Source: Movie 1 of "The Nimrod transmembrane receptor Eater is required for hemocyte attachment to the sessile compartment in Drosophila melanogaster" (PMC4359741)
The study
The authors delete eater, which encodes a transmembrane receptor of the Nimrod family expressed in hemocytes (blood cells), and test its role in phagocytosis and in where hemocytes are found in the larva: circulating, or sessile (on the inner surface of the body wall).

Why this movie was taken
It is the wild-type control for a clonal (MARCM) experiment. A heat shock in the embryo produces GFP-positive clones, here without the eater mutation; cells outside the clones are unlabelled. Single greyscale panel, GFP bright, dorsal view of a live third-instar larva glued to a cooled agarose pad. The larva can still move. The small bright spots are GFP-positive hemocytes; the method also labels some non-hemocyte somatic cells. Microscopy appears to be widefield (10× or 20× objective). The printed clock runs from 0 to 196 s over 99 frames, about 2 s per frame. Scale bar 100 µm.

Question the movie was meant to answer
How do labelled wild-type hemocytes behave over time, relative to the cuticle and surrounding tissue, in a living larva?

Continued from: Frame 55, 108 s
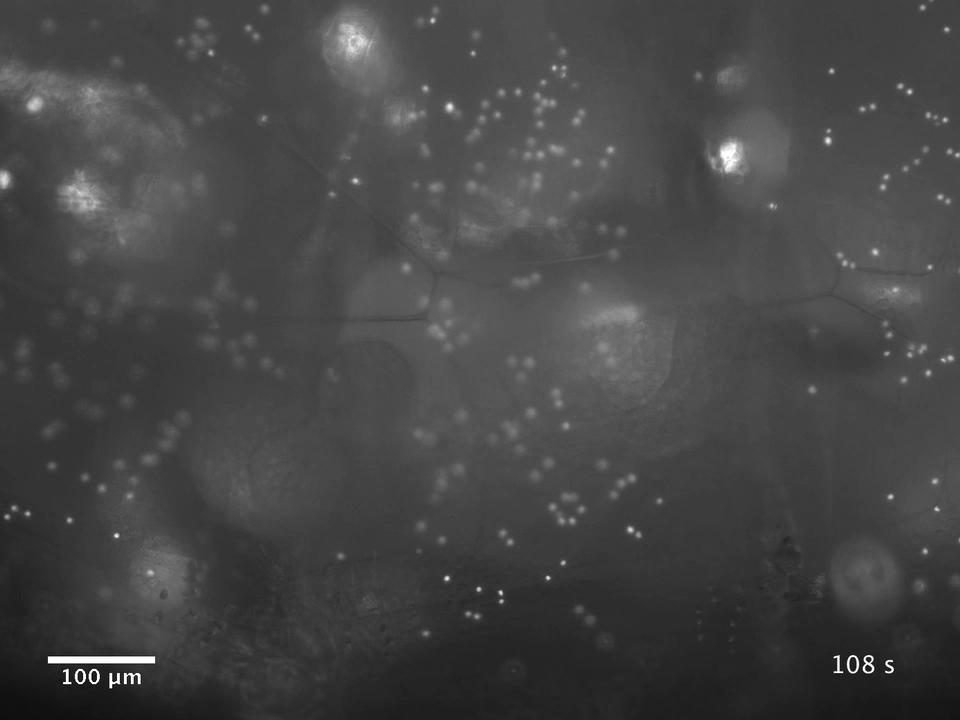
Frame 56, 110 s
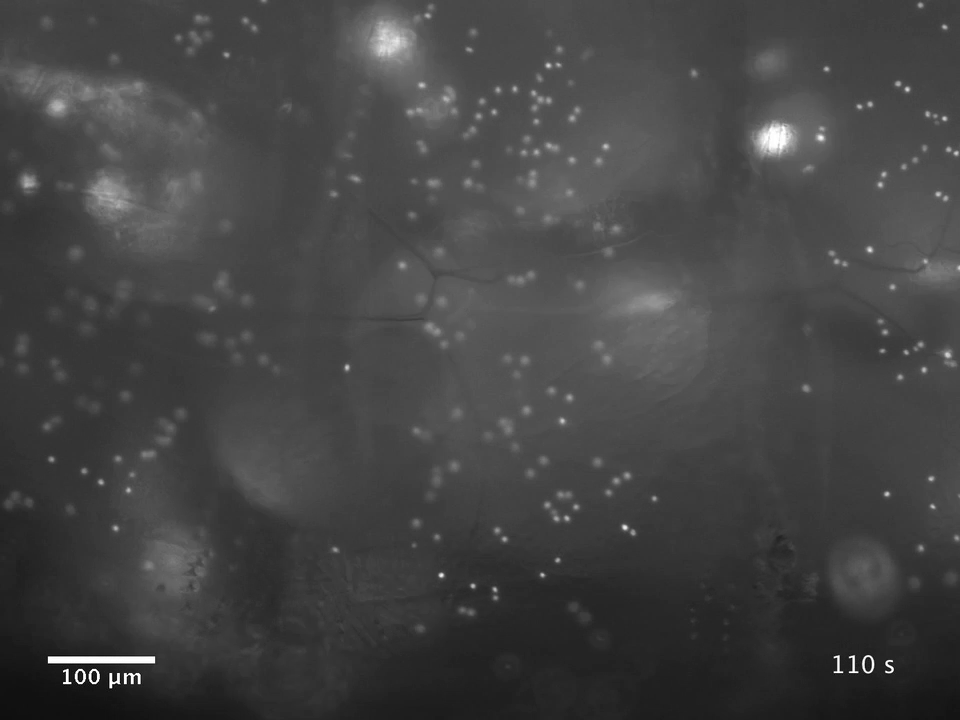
The larva's viscera now recoil along the body axis, reversing the slide of the contraction before, while the wall is still settling; muscle relaxation or pressure rebound probably drives it. The brightest GFP-positive body and the large bodies in the central segment return by about 35-45 µm, and those on the left by about 25 µm. Wall hemocytes shift only about 3-6 µm, mostly the opposite way, and keep their pairs and arcs. In the right patch, one hemocyte lay over a labelled body and stays in place as that body slips some 40 µm from beneath it. This again points to attachment at the wall.

The central tracheal fork stays with its hemocytes this time, consistent with a slack tether. The cell that returned beside its two right-patch neighbours also stays with the wall.

Below the brightest body, a doubled spot gives way to an elongated one about 50 µm away, moving in the same general sense as that body but more obliquely. It may be a loose hemocyte, or a cell sitting on internal tissue and carried back with it. The link is tentative, and no attached cell visibly releases in this step.

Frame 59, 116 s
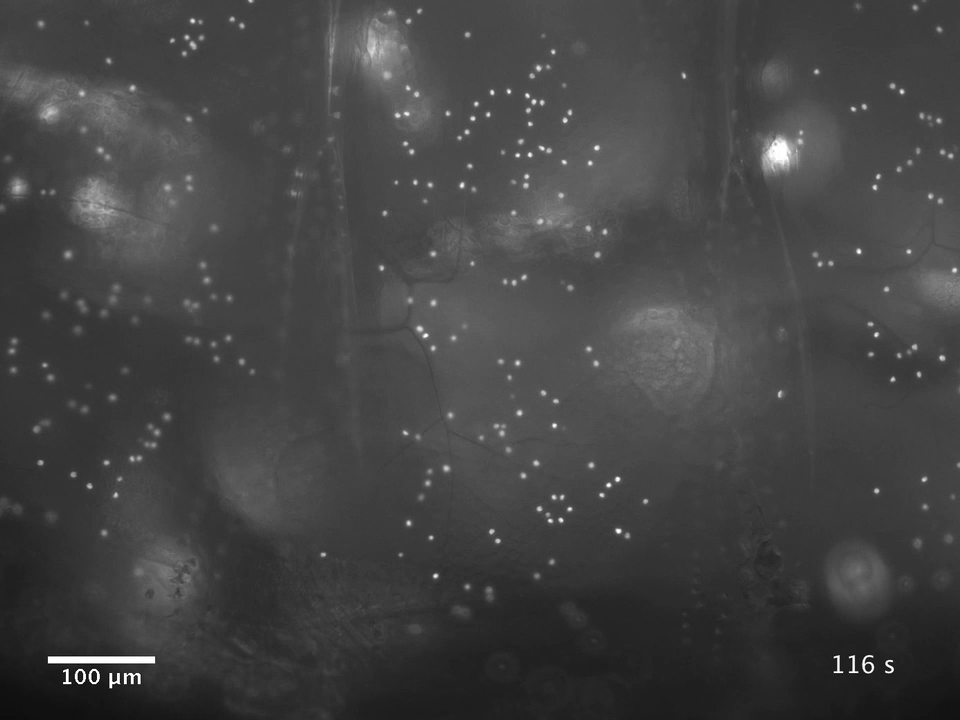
The larva's body wall is probably relaxing and settling back into place, carrying its hemocytes with it. Most of the change comes by 112 s; by 114-116 s the animal is nearly still. Left and central hemocytes return to focus together and the patches shift about 6-12 µm the same way along the body axis, with their rows, pairs and central ring intact. Surviving both contraction and relaxation fits lasting attachment better than chance trapping.

At the front of the right patch, cells move farther, one by about 25 µm in shrinking steps, and the row of three lengthens, as expected if a compressed segment boundary is unfolding. Fine lines across both segment boundaries sharpen too, perhaps muscle edges or cuticle folds.

The central tracheal fork slides about 20 µm, and one labelled cell beside it moves as far while nearby hemocytes shift only about 7 µm. This strengthens the idea that a few cells sit on trachea or internal tissue.

The elongated spot below the brightest body is gone by 112 s, so it may have been swept away or left focus.

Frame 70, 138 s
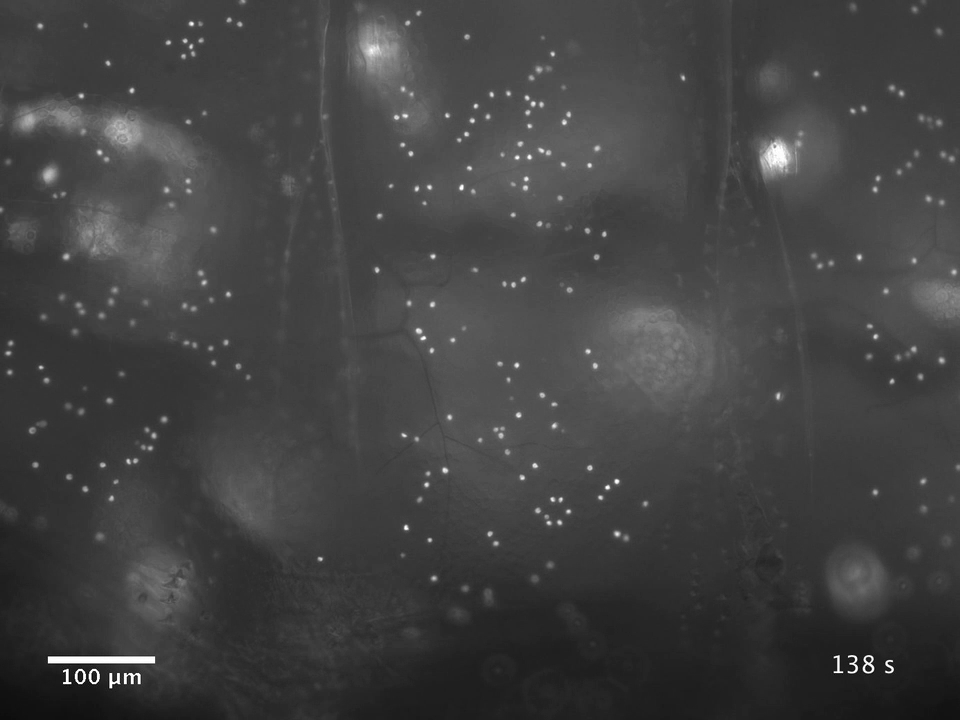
The larva's wall is at rest while soft tissue inside shifts sideways, so this is internal movement without wall contraction. Over 22 s, wall hemocytes drift only about 1-5 µm, mostly in the left patch, keeping their rows and the central ring. Deeper GFP-positive tissue in the left segment is still until about 130 s, gives a brief sideways nudge of roughly 10-15 µm at 132 s, settles, then by 138 s slides roughly 20-50 µm across the body axis and brings new lobes into view. Hemocytes directly over it stay put, extending the evidence for wall attachment to sideways shear.

The lobed tissue near the presumed midline dims by 134 s and is gone by 138 s, having slid or sunk out of focus. A small and then a larger excursion after a quiet period fits gut movement or an intermittent heartbeat; neither organ is visible enough to decide.

The right-patch hemocyte that came back beside its two neighbours by 106 s keeps its distance from them throughout, to within about a micrometre. That strengthens the idea that a hemocyte can let go and be held again. Two left-segment hemocytes draw closer at 138 s, one shifting about 10 µm, perhaps pushed from below. No clear streaks mark circulating cells.

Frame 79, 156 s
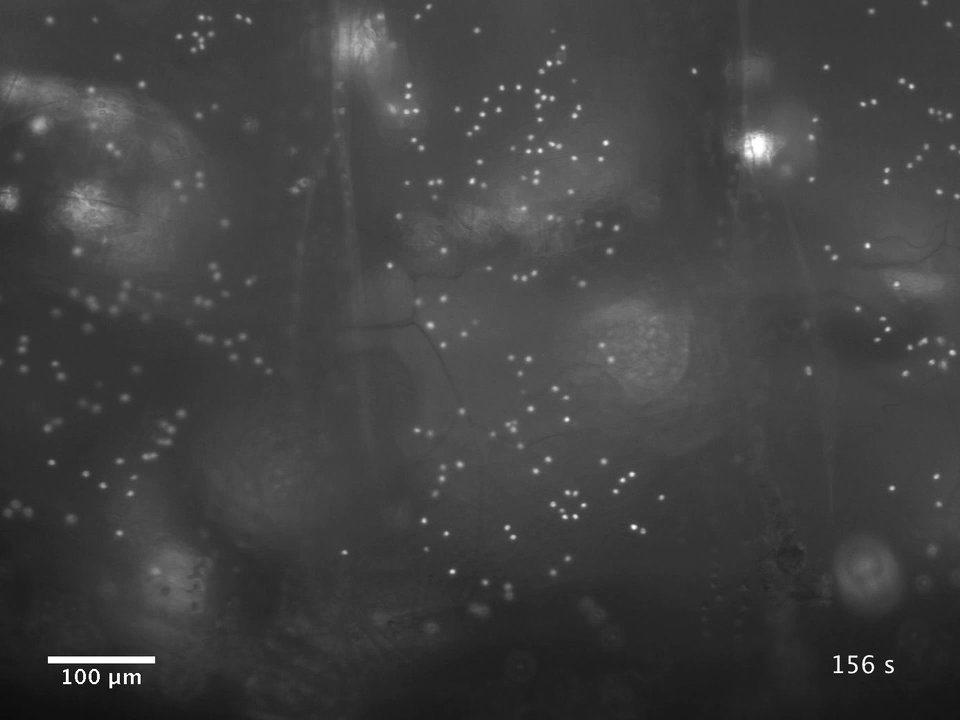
The larva's internal tissue pulses sideways repeatedly while the wall rests, and a new contraction follows. The deeper left-segment tissue is displaced at 138 s, back by 140 s, out again by about 20 µm at 144 s and back by 146 s, then out by 20-25 µm at 150 s and back by 152 s. Smaller bodies swing farther, and the lobed tissue near the presumed midline disappears and returns in step. Wall hemocytes as a group ignore these swings, though one labelled cell in the left patch appears to shift with each, so it may sit on internal tissue. Brief pulses seen every 6 s suggest rhythmic heart or gut pumping; with a frame every 2 s the real rhythm could be faster.

Between 152 and 156 s, hemocytes move together by about 10-17 µm, keeping most pairs and the central ring, while the two brightest central and right bodies slide the other way. The large central body passes beneath a hemocyte pair, roughly 30 µm relative to it. Left cells blur, probably as the wall lifts.

Not every cell holds. At the front of the right patch, one member of the row of three shifts about 12 µm toward another neighbour at 154 s and is no longer seen there at 156 s. A labelled cell near that boundary travels about 35 µm obliquely; it may be loosely held or on internal tissue.

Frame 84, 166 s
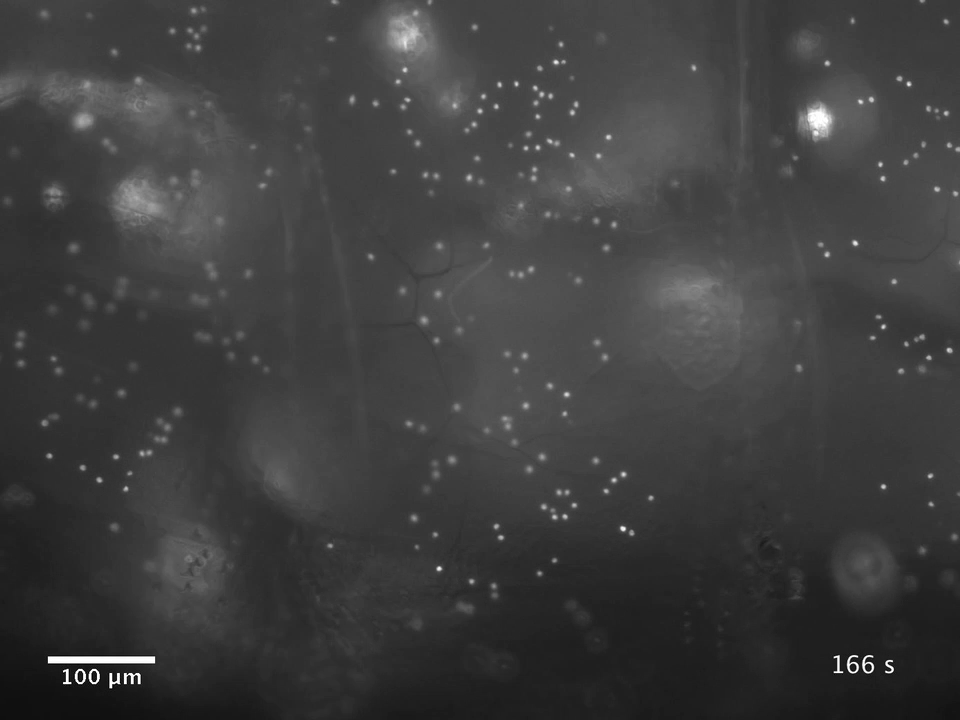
The larva rocks through a small movement and then contracts again, and the wall hemocytes hold against the resulting surge of internal organs. Between 156 and 160 s, the brightest GFP-positive body slides about 20 µm along the body axis while the hemocytes shift 5-10 µm the other way; both partly return by 164 s. Within the next 2 s, the large bodies in all three segments surge roughly 40-65 µm, probably as muscle contraction displaces organs and hemolymph.

The pair over the large central body is a good test: it shifts only about 5 µm while that body slides out from beneath it. The central ring also stays intact.

Hemocytes along the left edge of the central patch move about 15-20 µm toward the left patch, twice as far as most others, which suggests local compression at the segment boundary. The central tracheal fork barely moves, even though the viscera surge, so it is not simply carried by them.

Below the brightest body, an elongated spot at 164 s has a likely source. A round cell sits beside the front of the right-patch row at 160-162 s and is gone by 164 s, when the streak lies about 33 µm away along an oblique line. A spot roughly 60 µm farther on that line at 166 s may be the same cell. It moves much faster than the wall, so it is probably a loose hemocyte carried by fluid.

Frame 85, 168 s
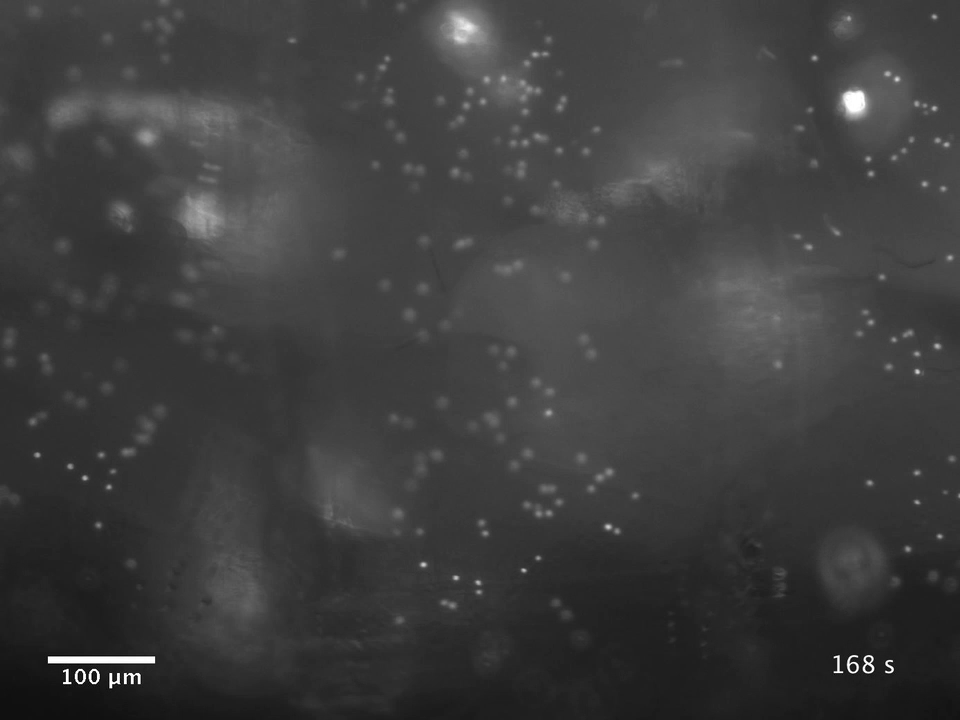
The contraction is still building: the larva's viscera keep surging along the body axis while the wall is drawn the opposite way. Large GFP-positive bodies travel roughly 40-70 µm in 2 s, and most hemocytes shift only about 10-17 µm, so the central body slips about 80 µm past its neighbours. Rows, pairs and the central ring persist. The brightest body slides beneath one pair, now hidden in its glare. Left and central hemocytes defocus, probably because the wall lifts, so I cannot reliably track the central tracheal fork.

Hemocytes along the front of the right patch move about 20 µm toward the central patch, roughly twice as far as cells deeper in their own patch, suggesting that the wall near this boundary is shortening.

Streaks here need caution. One between the patches lines up with a previously round cell shifted about as far as this boundary, so it is probably an attached cell smeared by wall motion. Another, curved, may have the same origin. A third has no clear source and could be circulating.

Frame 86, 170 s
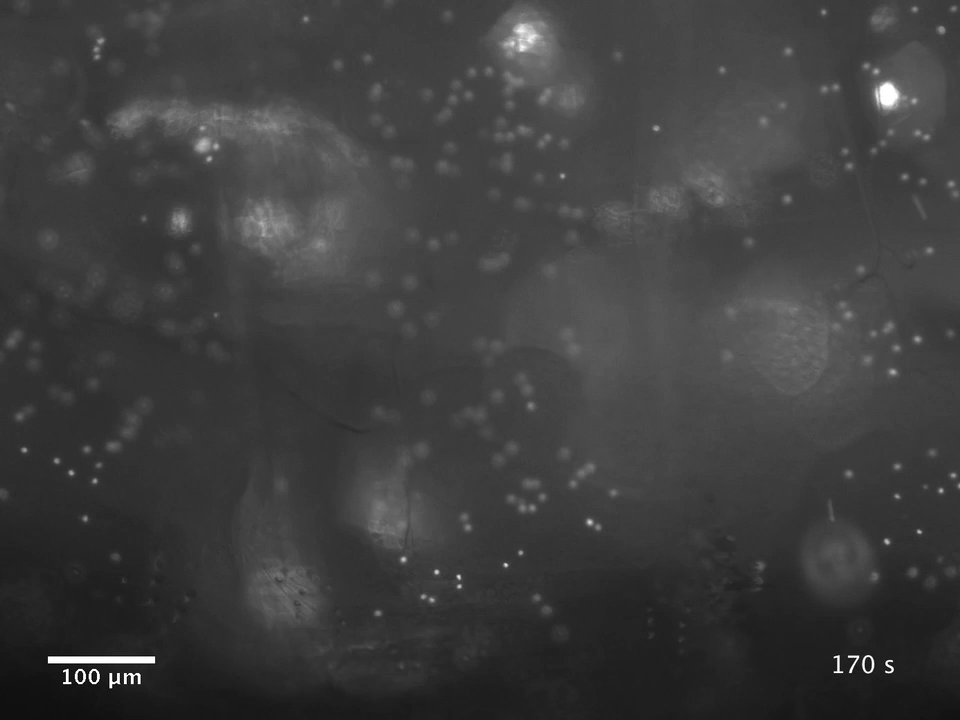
The contraction carries on: the larva's viscera surge one way while its wall shortens the other, and the wall hemocytes still hold formation. Large GFP-positive bodies in the left and central segments slide about 60 µm in 2 s, and the brightest body about 30 µm. Hemocytes shift back by about 12 µm in the left patch, 15-19 µm in the central and 20-22 µm in the right, keeping their rows. As the brightest body slides off, a pair appears about where wall motion should have carried the pair hidden in its glare, so this passage probably did not dislodge them.

Several cells ahead of the right patch appear to move 40-50 µm toward the central patch, suggesting stronger wall shortening there.

Two new straight streaks, each about 20-25 µm long, lie across the axis of wall motion among round neighbours; they are good candidates for circulating hemocytes. Small sharp cells also appear among blurred wall hemocytes as cobbled, fat-body-like tissue sharpens, so they probably lie deeper, floating or on internal tissue.

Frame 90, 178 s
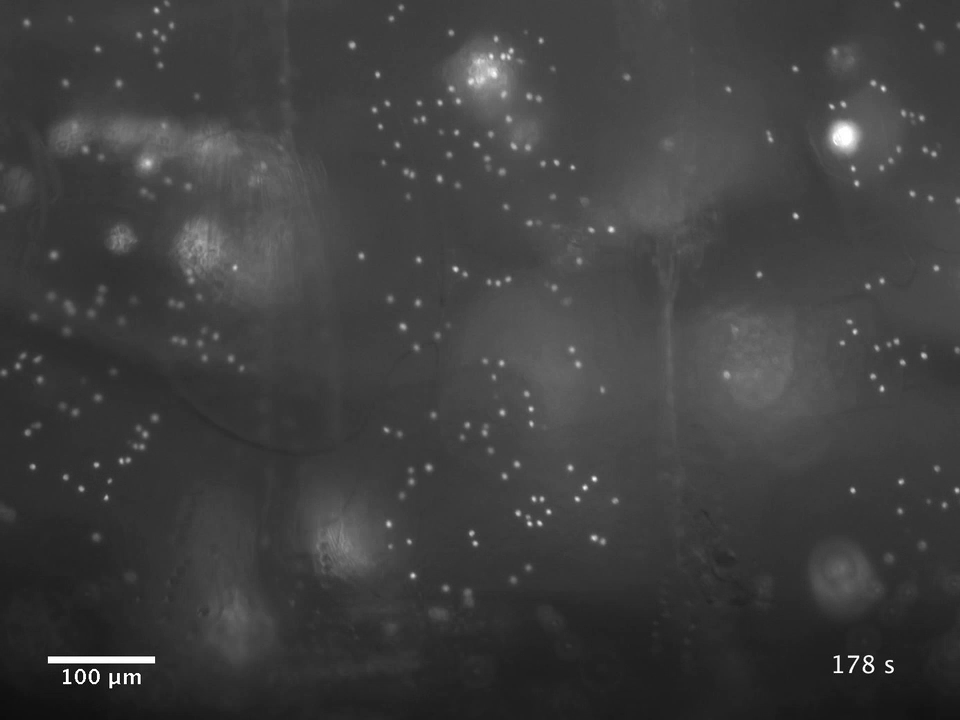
The contraction peaks and then releases: the larva's viscera recoil, while its wall settles back with the hemocytes still in formation. Until about 174 s the large GFP-positive bodies creep on another 10-25 µm. By 178 s they have slid back about 60 µm along the body axis and also sideways, probably as the muscles relax. The wall reverses the other way, its hemocytes ending only about 15-20 µm from their 170 s positions, mostly sideways.

Central hemocytes refocus first, left ones more fully by 178 s, as the wall returns to the focal plane. The central ring and many pairs and rows survive, and hemocytes over the large central body are not dragged back with it.

Two of the small sharp cells near the left bodies, one in line with the trachea, move the same way as those bodies between 172 and 174 s, so they probably sit on internal tissue rather than float freely. Both streaks seen at 170 s are gone by 172 s and cannot be traced. Left cells elongated at 176 s probably smeared with the moving wall.

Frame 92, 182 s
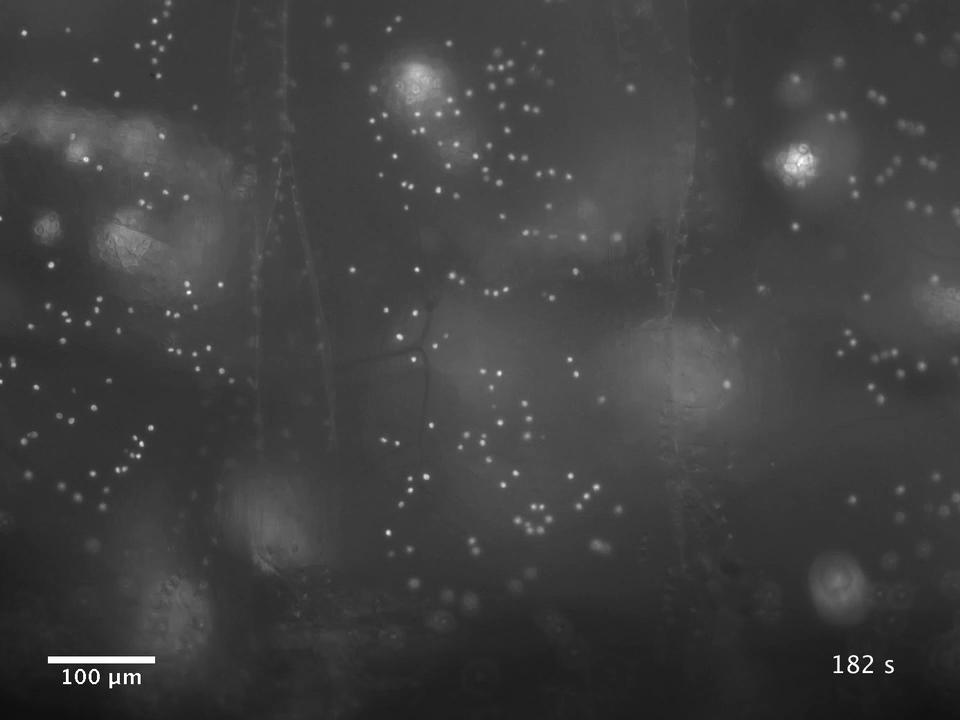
The larva's relaxing wall first carries everything sideways, then the viscera finish sliding back along the body axis, probably as muscles relax and pressure falls. By 180 s, hemocytes and most large GFP-positive bodies shift about 10-20 µm together, so shared motion alone is weak evidence of attachment. Over the next 2 s the layers part: large bodies slide roughly 40-60 µm in the same direction as their recoil at 174-178 s, while wall hemocytes move only about 2-6 µm and keep their rows and central ring. This step brings the viscera much nearer to where they lay before the long contraction. One hemocyte starts near one edge of a large body between the central and right patches and ends near the other as that body slips beneath it, another clear sign of wall attachment.

The central tracheal fork slips only about 10 µm past nearby cells, consistent with partial tethering. Left hemocytes sharpen as right ones blur, probably because the wall tilts. The brightest body resolves into rounded units, which fits fat body.

A paired streak beside the central patch at 180 s, absent by 182 s, may be circulating cells, but no release is visible.

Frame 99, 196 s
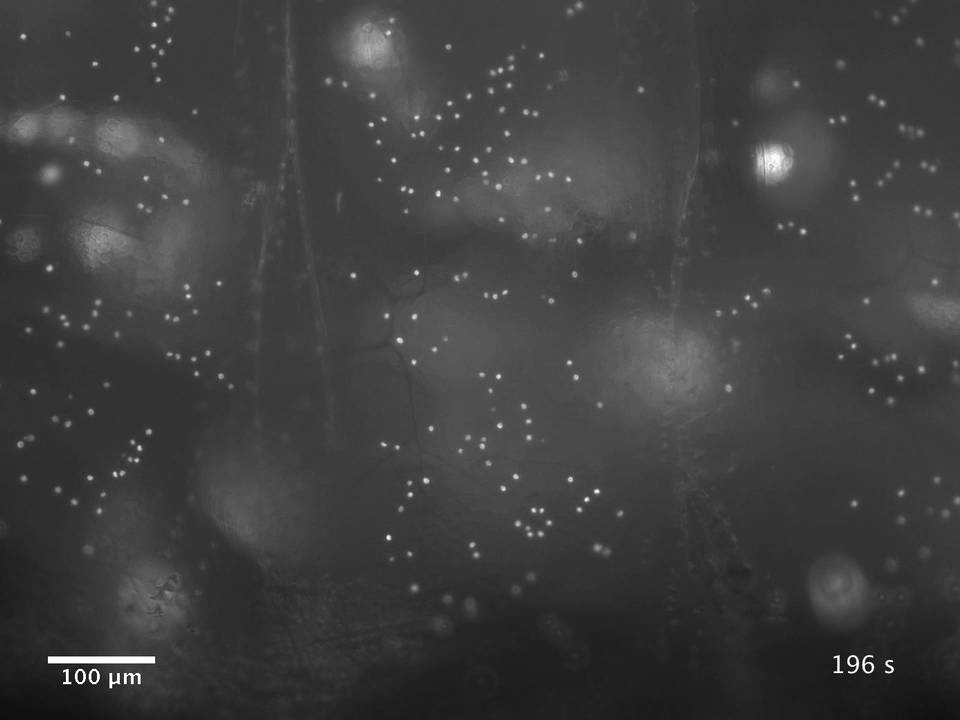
The larva's wall settles while its viscera creep and then pulse beneath it, so the recording ends with most labelled hemocytes still in formation. Between 186 and 196 s the large central GFP-positive body slides in steps, about 40 µm along and across the body axis, and the brightest body about 16 µm. In the last 2 s the left-segment tissue jumps about 20 µm sideways. Hemocytes shift only about 2-5 µm, and one stays in place as the central body moves under it. The central tracheal fork slips roughly 28 µm past cells that barely move.

Near the right boundary, a lone cell is joined by three others between 188 and 192 s, and the row then holds still. After smearing of that wall at 188 s, an unfolding crease probably exposed attached cells; settling of circulating ones is less likely but possible. A faint streak at 196 s near the left boundary is another untraceable candidate for circulation.

Over 196 s, wild-type hemocytes mostly behave as a stable sessile population, yet a few that had held still were displaced independently, and one apparently left its neighbours and was caught again beside them. This control alone cannot show whether Eater provides that attachment.

